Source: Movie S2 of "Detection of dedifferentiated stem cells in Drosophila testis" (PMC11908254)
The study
The authors build genetic marking tools meant to label differentiating germ cells permanently, so that cells returning to the stem cell state can be recognised, and use long-term live imaging to check where and when the label switches on.

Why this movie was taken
It tests one version of the tool in a dissected, cultured adult testis, imaged at its tip. FLPD5 recombinase is driven directly by the bam promoter; recombination removes a stop cassette so that, with nosGal4, germline cells make membrane-targeted mCD8-GFP (green). Vasa-mCherry (magenta) marks germline cells. The label "Hub" marks the cluster of post-mitotic cells to which germline stem cells attach. The arrowhead marks a cell the authors follow. Confocal (Airyscan) z-stacks were taken every 10 min; whether frames are single planes or projections is not stated. Single panel; printed clock 0 to 460 min. Scale bar 10 µm.

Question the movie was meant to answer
Does the GFP reporter change in any germline cell during the recording, and if so when and where relative to the hub?

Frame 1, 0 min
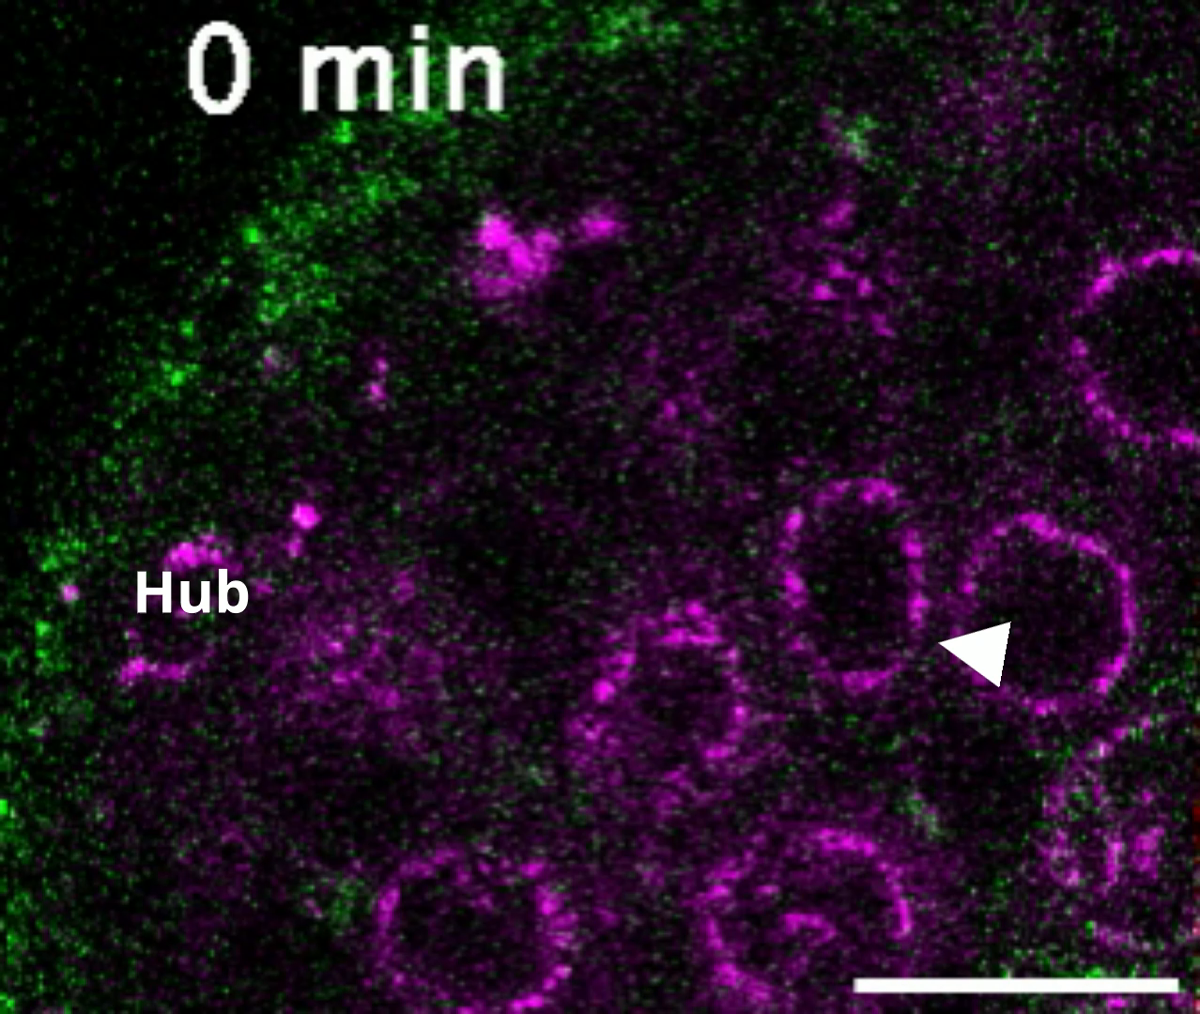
At the tip of the testis, germline stem cells attach to the hub, whose signals, together with those of neighbouring somatic cells, keep them undifferentiated. From other work, a stem cell's displaced daughter becomes a gonialblast and divides with incomplete cytokinesis into connected spermatogonia. Bam is repressed in stem cells and is reported mainly at the 4- to 8-cell stage [PMC6070334], where it drives the switch from proliferation to differentiation. Spermatogonia can also revert to stem cells, and this tool aims to give them a permanent record of having expressed bam. Here, bam-driven FLPD5 should excise the stop cassette, after which nosGal4 can drive mCD8-GFP. GFP would therefore report past recombination, delayed by the time needed to make recombinase, cut DNA and produce fluorescent protein.

At the start, no germline cell has a convincing GFP outline, including the cell at the arrowhead, about 20 µm from the hub. Germ cells farther away carry a weak haze, about twice the GFP-channel level nearer the hub, which could be reporter already on. The signal along the testis edge is probably sheath autofluorescence or background. Vasa-mCherry forms granular rings around dark nuclei, as expected for perinuclear nuage, so these are germline cells with intact nuclei. The authors call the marked cell a gonialblast, but the frames show neither its stage nor bam activity. Absence of GFP cannot exclude recent bam expression or recombination.

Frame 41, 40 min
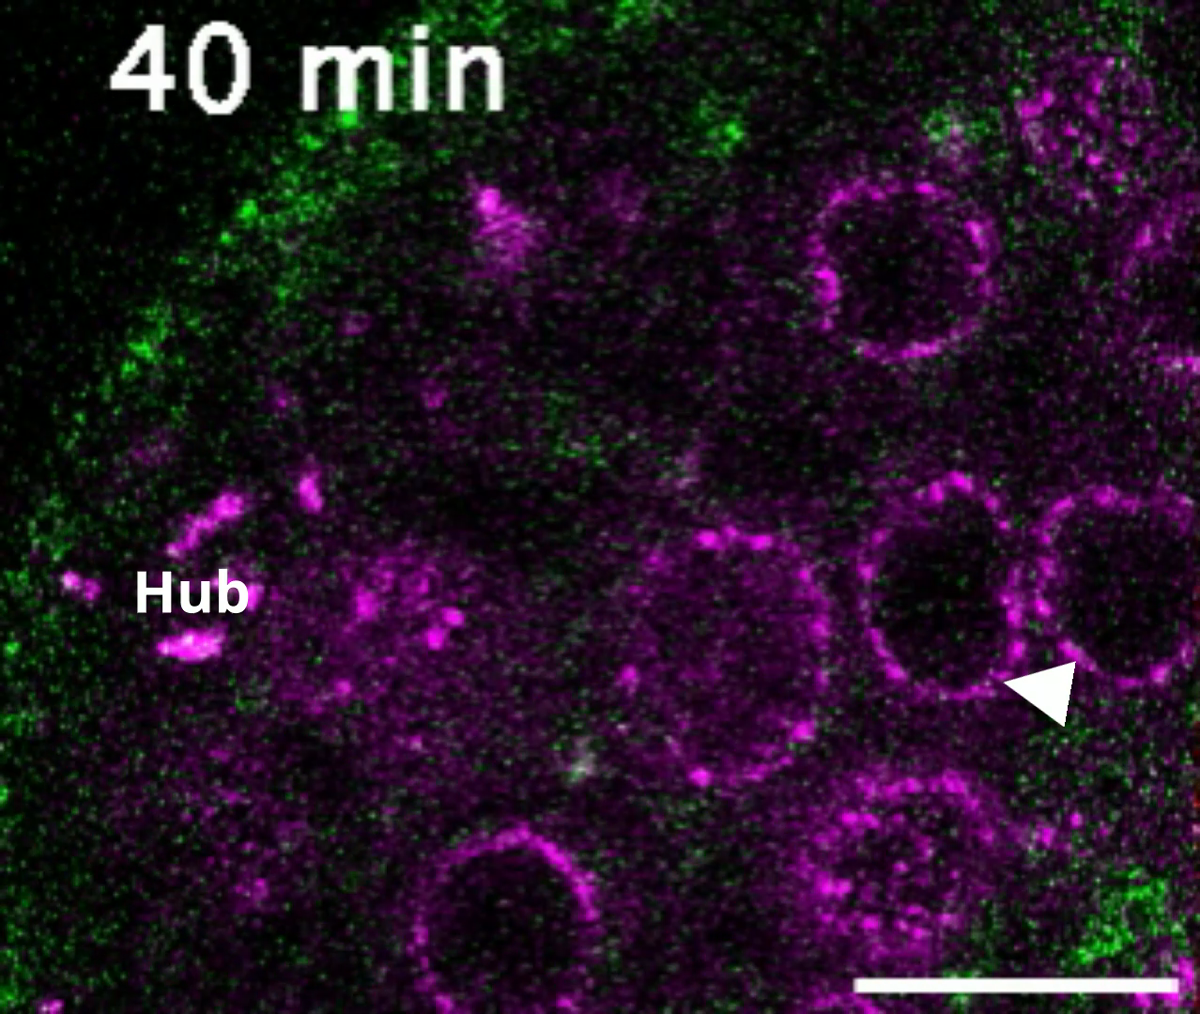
The followed germline cell still shows no reporter activation after 40 min: no mCD8-GFP outlines its membrane above the surrounding noise. Either bam-driven FLPD5 has not yet removed its stop cassette, or it has and too little GFP has been made to detect; the frames cannot separate these. Its Vasa-mCherry remains in granules around an intact dark nucleus, with no sign of division.

The cell lies a few micrometres farther from the hub, but neighbouring germ cells shift in broadly the same direction, so this is probably tissue movement, perhaps from the contractile sheath, rather than migration. Beside the hub, a germ cell's nuage changes from diffuse to a ring and back to scattered granules, which fits a changing optical section better than nuage reorganisation.

Farther from the hub, patchy GFP-channel signal becomes more noticeable beyond the followed cell. It could be early reporter in another germ cell or background from a newly exposed plane, and does not yet trace a clear membrane.

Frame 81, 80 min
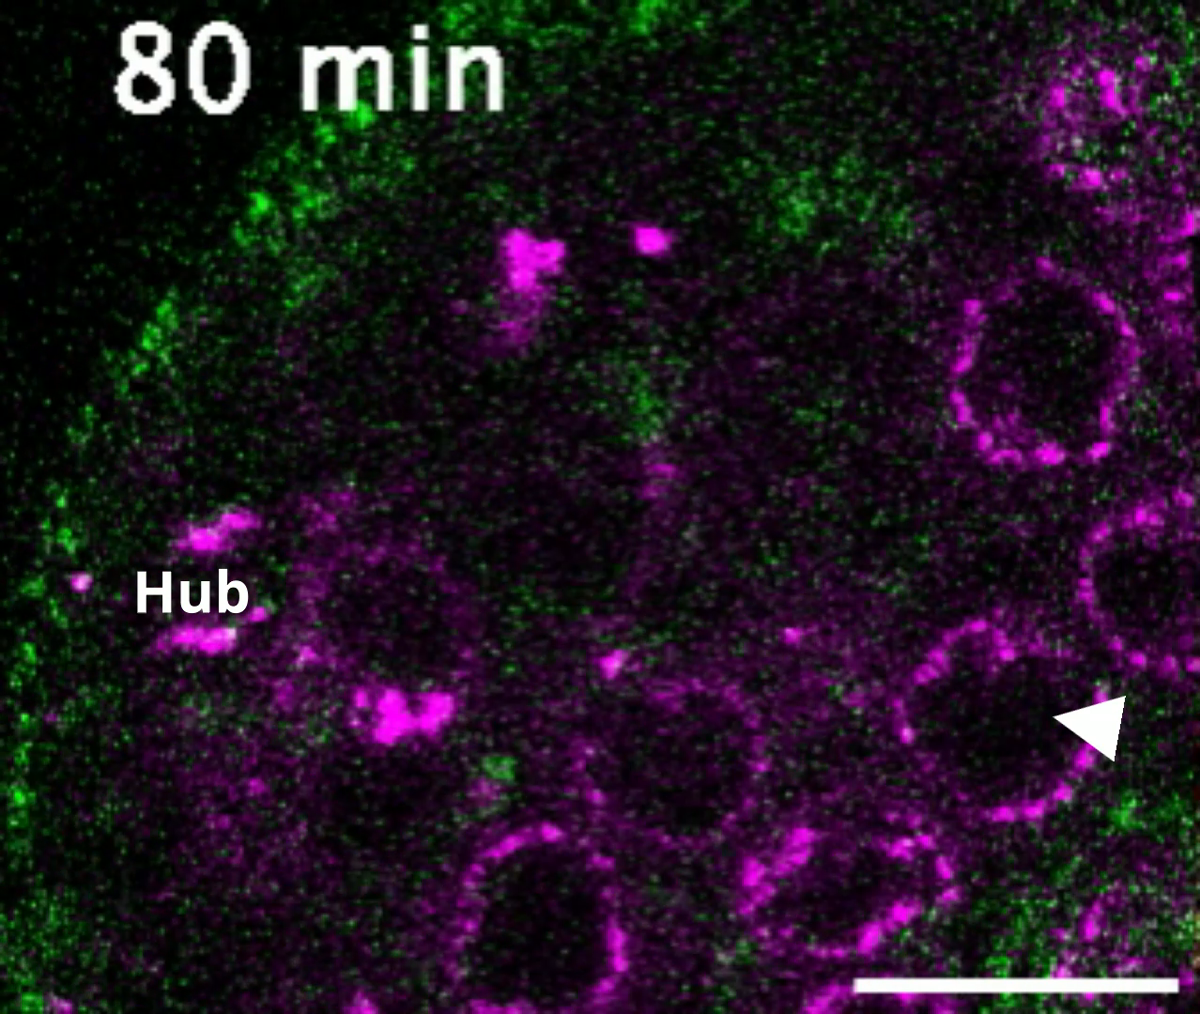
The followed germline cell still has no detectable reporter at 80 min: no mCD8-GFP traces its nucleus or membrane, so bam-driven recombination has either not occurred or not yet yielded enough GFP to see. It remains a single cell with one dark nucleus.

Its nucleus is being deformed, however. The Vasa-mCherry ring is elongated at 50 to 60 min and dented on the side touching the next, hub-distant germ cell; by 70 min it bends around a deep notch facing the hub, which is only shallow at 80 min. This reversible change probably reflects pressing by neighbouring cells as the tissue shifts, or a different section through an irregular nucleus. It is not evidence of mitosis. The cell, now about 25 µm from the hub, and its neighbours again drift together while the hub stays in place, supporting tissue movement over migration.

Beyond the cell, GFP-channel signal persists through the whole interval at about three times the level among germ cells nearer the hub, so it is not random noise. It does not outline a germ cell, so reporter already on there, somatic background and autofluorescence all remain possible. Germ cells beside the hub show no clear reporter.

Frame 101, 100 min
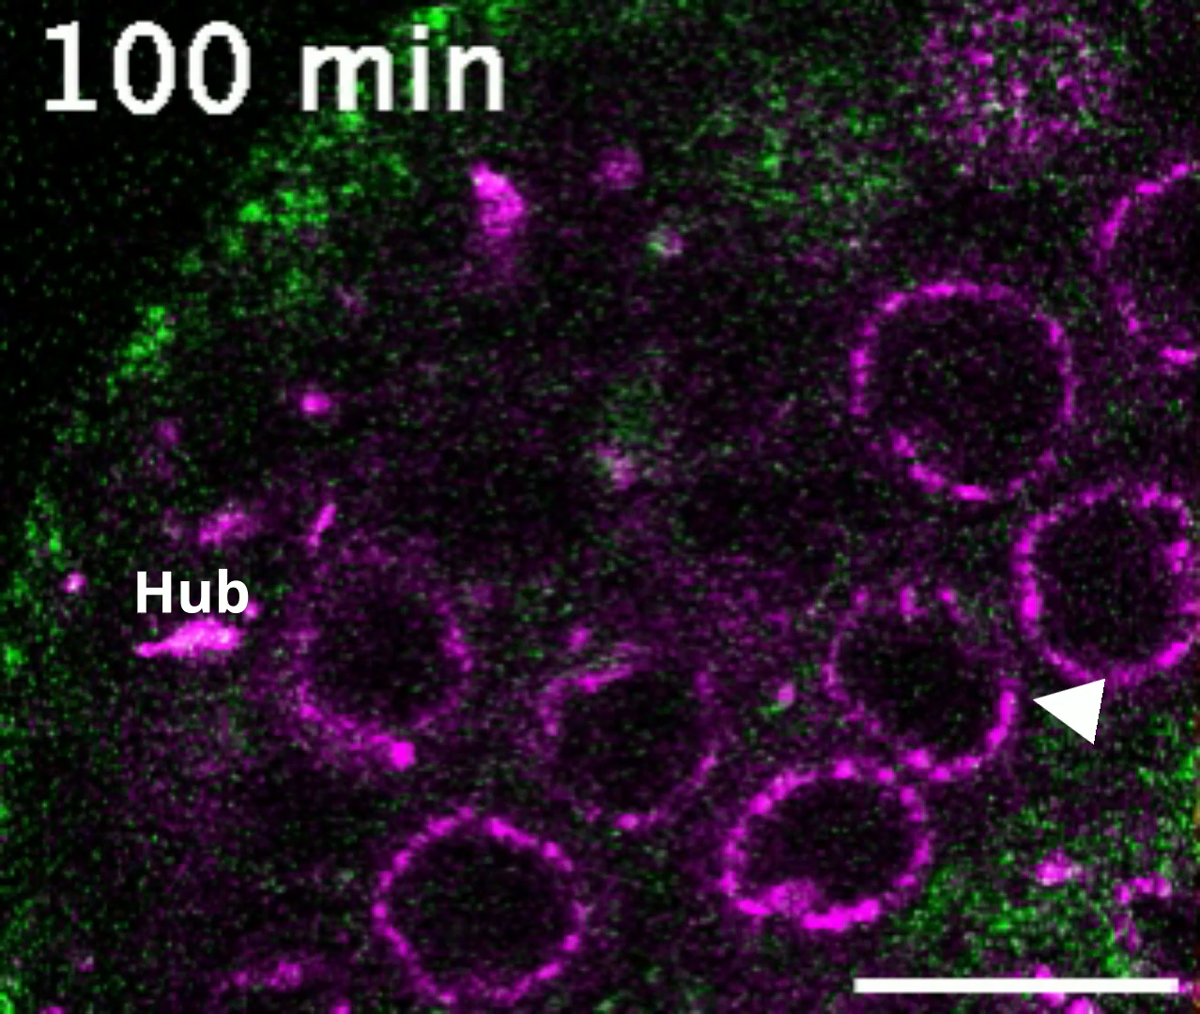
The followed germline cell has still not visibly switched on the reporter at 100 min. No mCD8-GFP traces its membrane, so recombination has either not happened or not yet yielded detectable protein. The cell stays in interphase, with Vasa-mCherry granules around one dark nucleus. The nuclear notch is gone by 90 min, when the nucleus tapers toward the hub; it is rounder at 100 min. Such quick reversals fit passing compression or a shifting section.

The cell now sits about 2 µm closer to the hub, but its neighbours moved the same way while the hub barely shifted. This is probably tissue movement, not the homing expected of a dedifferentiating cell.

Beyond the followed cell, the GFP-channel signal covers more area and surrounds some Vasa-positive granules. This makes reporter in nearby germ cells somewhat more plausible, but the drift also brings more of that region into view, and no membrane is clearly outlined. Germ cells beside the hub show no clear reporter.

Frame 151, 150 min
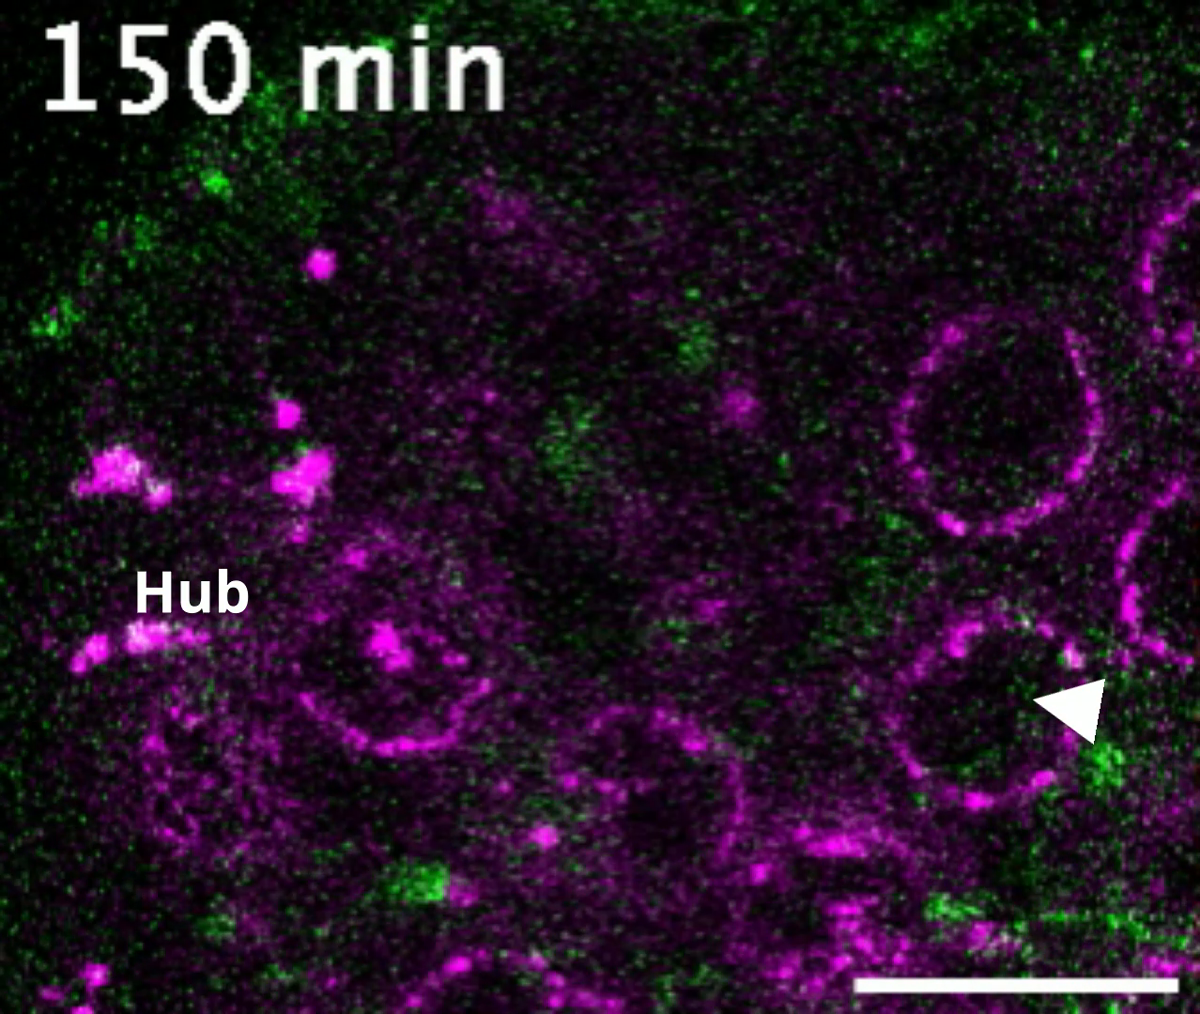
The followed germline cell has no continuous reporter outline at 150 min, but weak, broken GFP arcs lie along its Vasa-mCherry ring at 140 and 150 min. They are less than twice the level on neighbouring nuclei, so they could be the earliest mCD8-GFP or chance background. A compact GFP-channel patch beside the nucleus is new in the latest frame, but a similar patch lies among germ cells nearer the hub, so neither shows that recombination has occurred.

Beyond the cell, farther from the hub, the GFP-channel signal stays about three times that near the hub until 130 min. It also takes on cell-like form, curving around a nucleus-sized area at 130 min and running as a thin straight line, like a cell border, at 150 min. That makes labelled cells there more likely, probably germ cells that expressed bam earlier, although a somatic source is not excluded.

The cell's Vasa-mCherry granules still surround one dark nucleus, consistent with interphase. It lies about 2 µm farther from the hub, and several neighbours shift outward too, so the tissue is probably moving again. A nearby germ cell's nuage ring contracts and breaks into granules, while granules appear inside the ring of a hub-adjacent cell. Grazing sections through these nuclei explain this better than division or nuage reorganisation.

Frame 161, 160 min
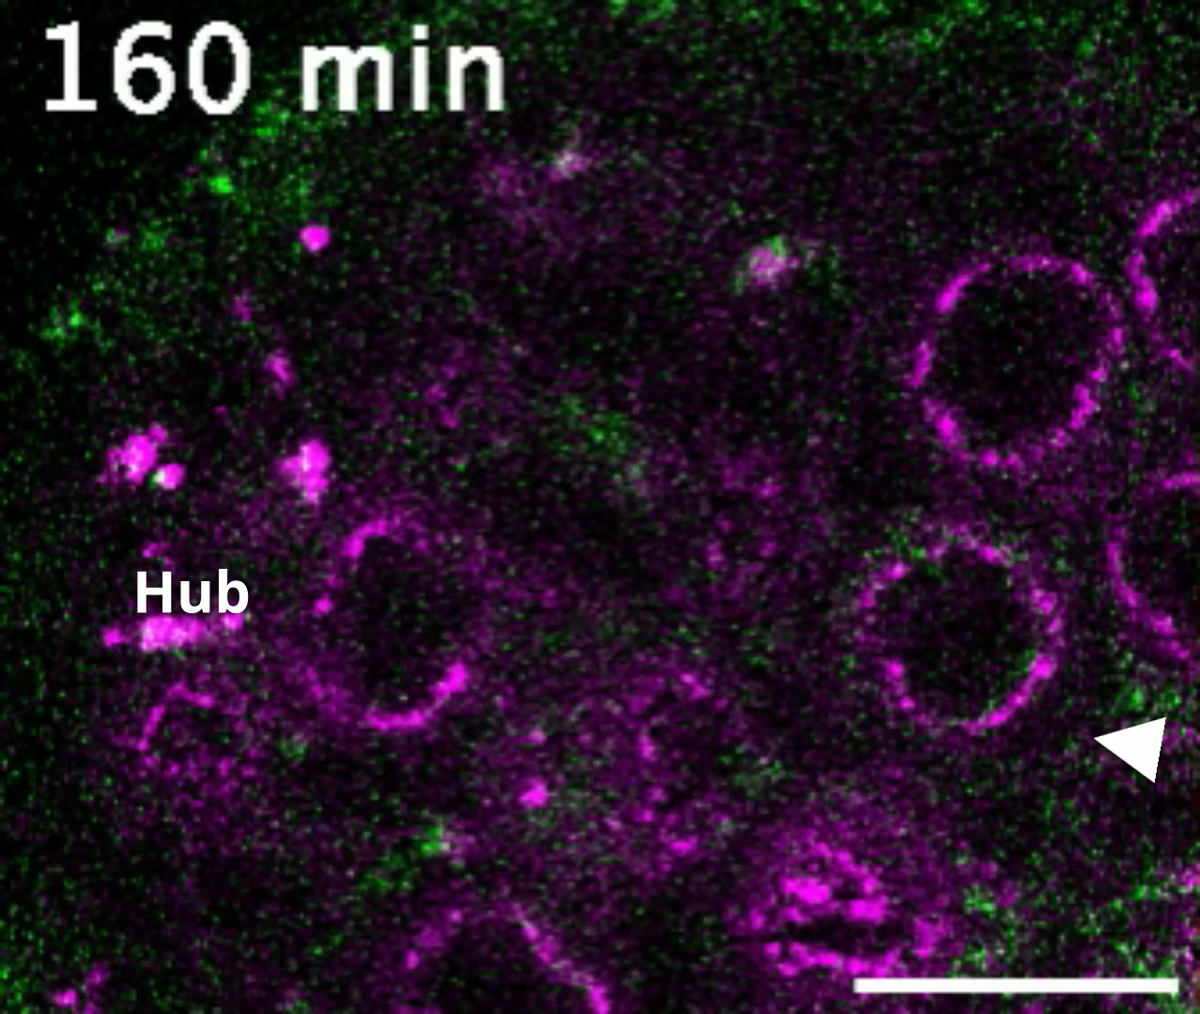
The followed germline cell now shows its reporter for the first time as a ring: at 160 min weak GFP follows most of its Vasa-mCherry ring, at about twice the level on other germ cell nuclei, which have equally strong nuage. That argues against bleed-through from Vasa. mCD8-GFP is made in the ER, which is continuous with the nuclear envelope, so new reporter could appear around the nucleus before it outlines the cell. No plasma membrane is traced, and the signal is still only modestly above noise. The patch beside its nucleus at 150 min has largely gone and the one nearer the hub has dimmed, probably because those structures left the optical section.

The cell's granules form a rounder ring around one dark nucleus, consistent with interphase. It has shifted about 2.5 µm, mostly sideways relative to the hub, and the germ cell next to it moved about 2 µm in a similar direction. The hub barely moved, so the tissue is probably sliding past it. Beside the hub, the granules inside the germ cell's ring have vanished, supporting the earlier reading of a grazing section.

The arrowhead starts this time point about 2 µm beyond the nuage ring and then returns to its edge, so it lags behind the tissue rather than marking another cell.

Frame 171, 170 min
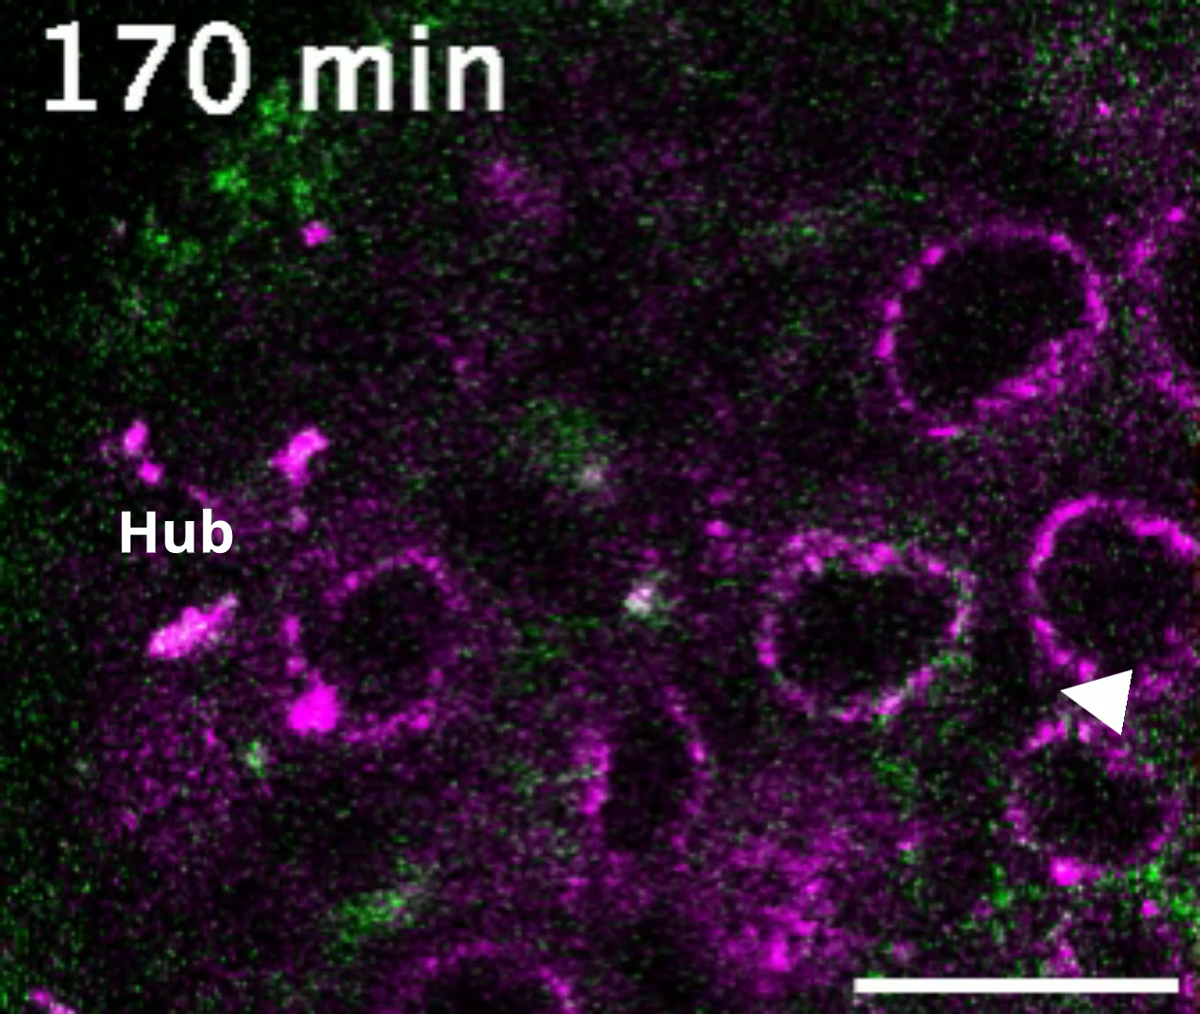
The followed germline cell is switching on its reporter. At 170 min GFP follows most of its Vasa-mCherry ring, stronger than at 160 min and about three times the level on neighbouring nuclei with equally bright or brighter nuage, which rules against simple bleed-through. A signal tied to the nuclear rim fits mCD8-GFP being made in the ER and nuclear envelope. Bam-driven FLPD5 must then have removed the stop cassette some time earlier. No plasma membrane is traced.

The activation is not unique to this cell. A smaller germ cell appears farther out, about 28 µm from the hub, probably carried into the section, and its nuage ring carries GFP of similar strength. It lies in the region that gave the patchy signal earlier, so some germ cells farther from the niche had probably recombined before this one.

The nucleus stays single and flattens slightly. The cell moves about 3 µm toward the hub, as does the germ cell on its far side, while the hub-adjacent cell shifts only about 1 µm. Tissue movement therefore explains this better than homing.

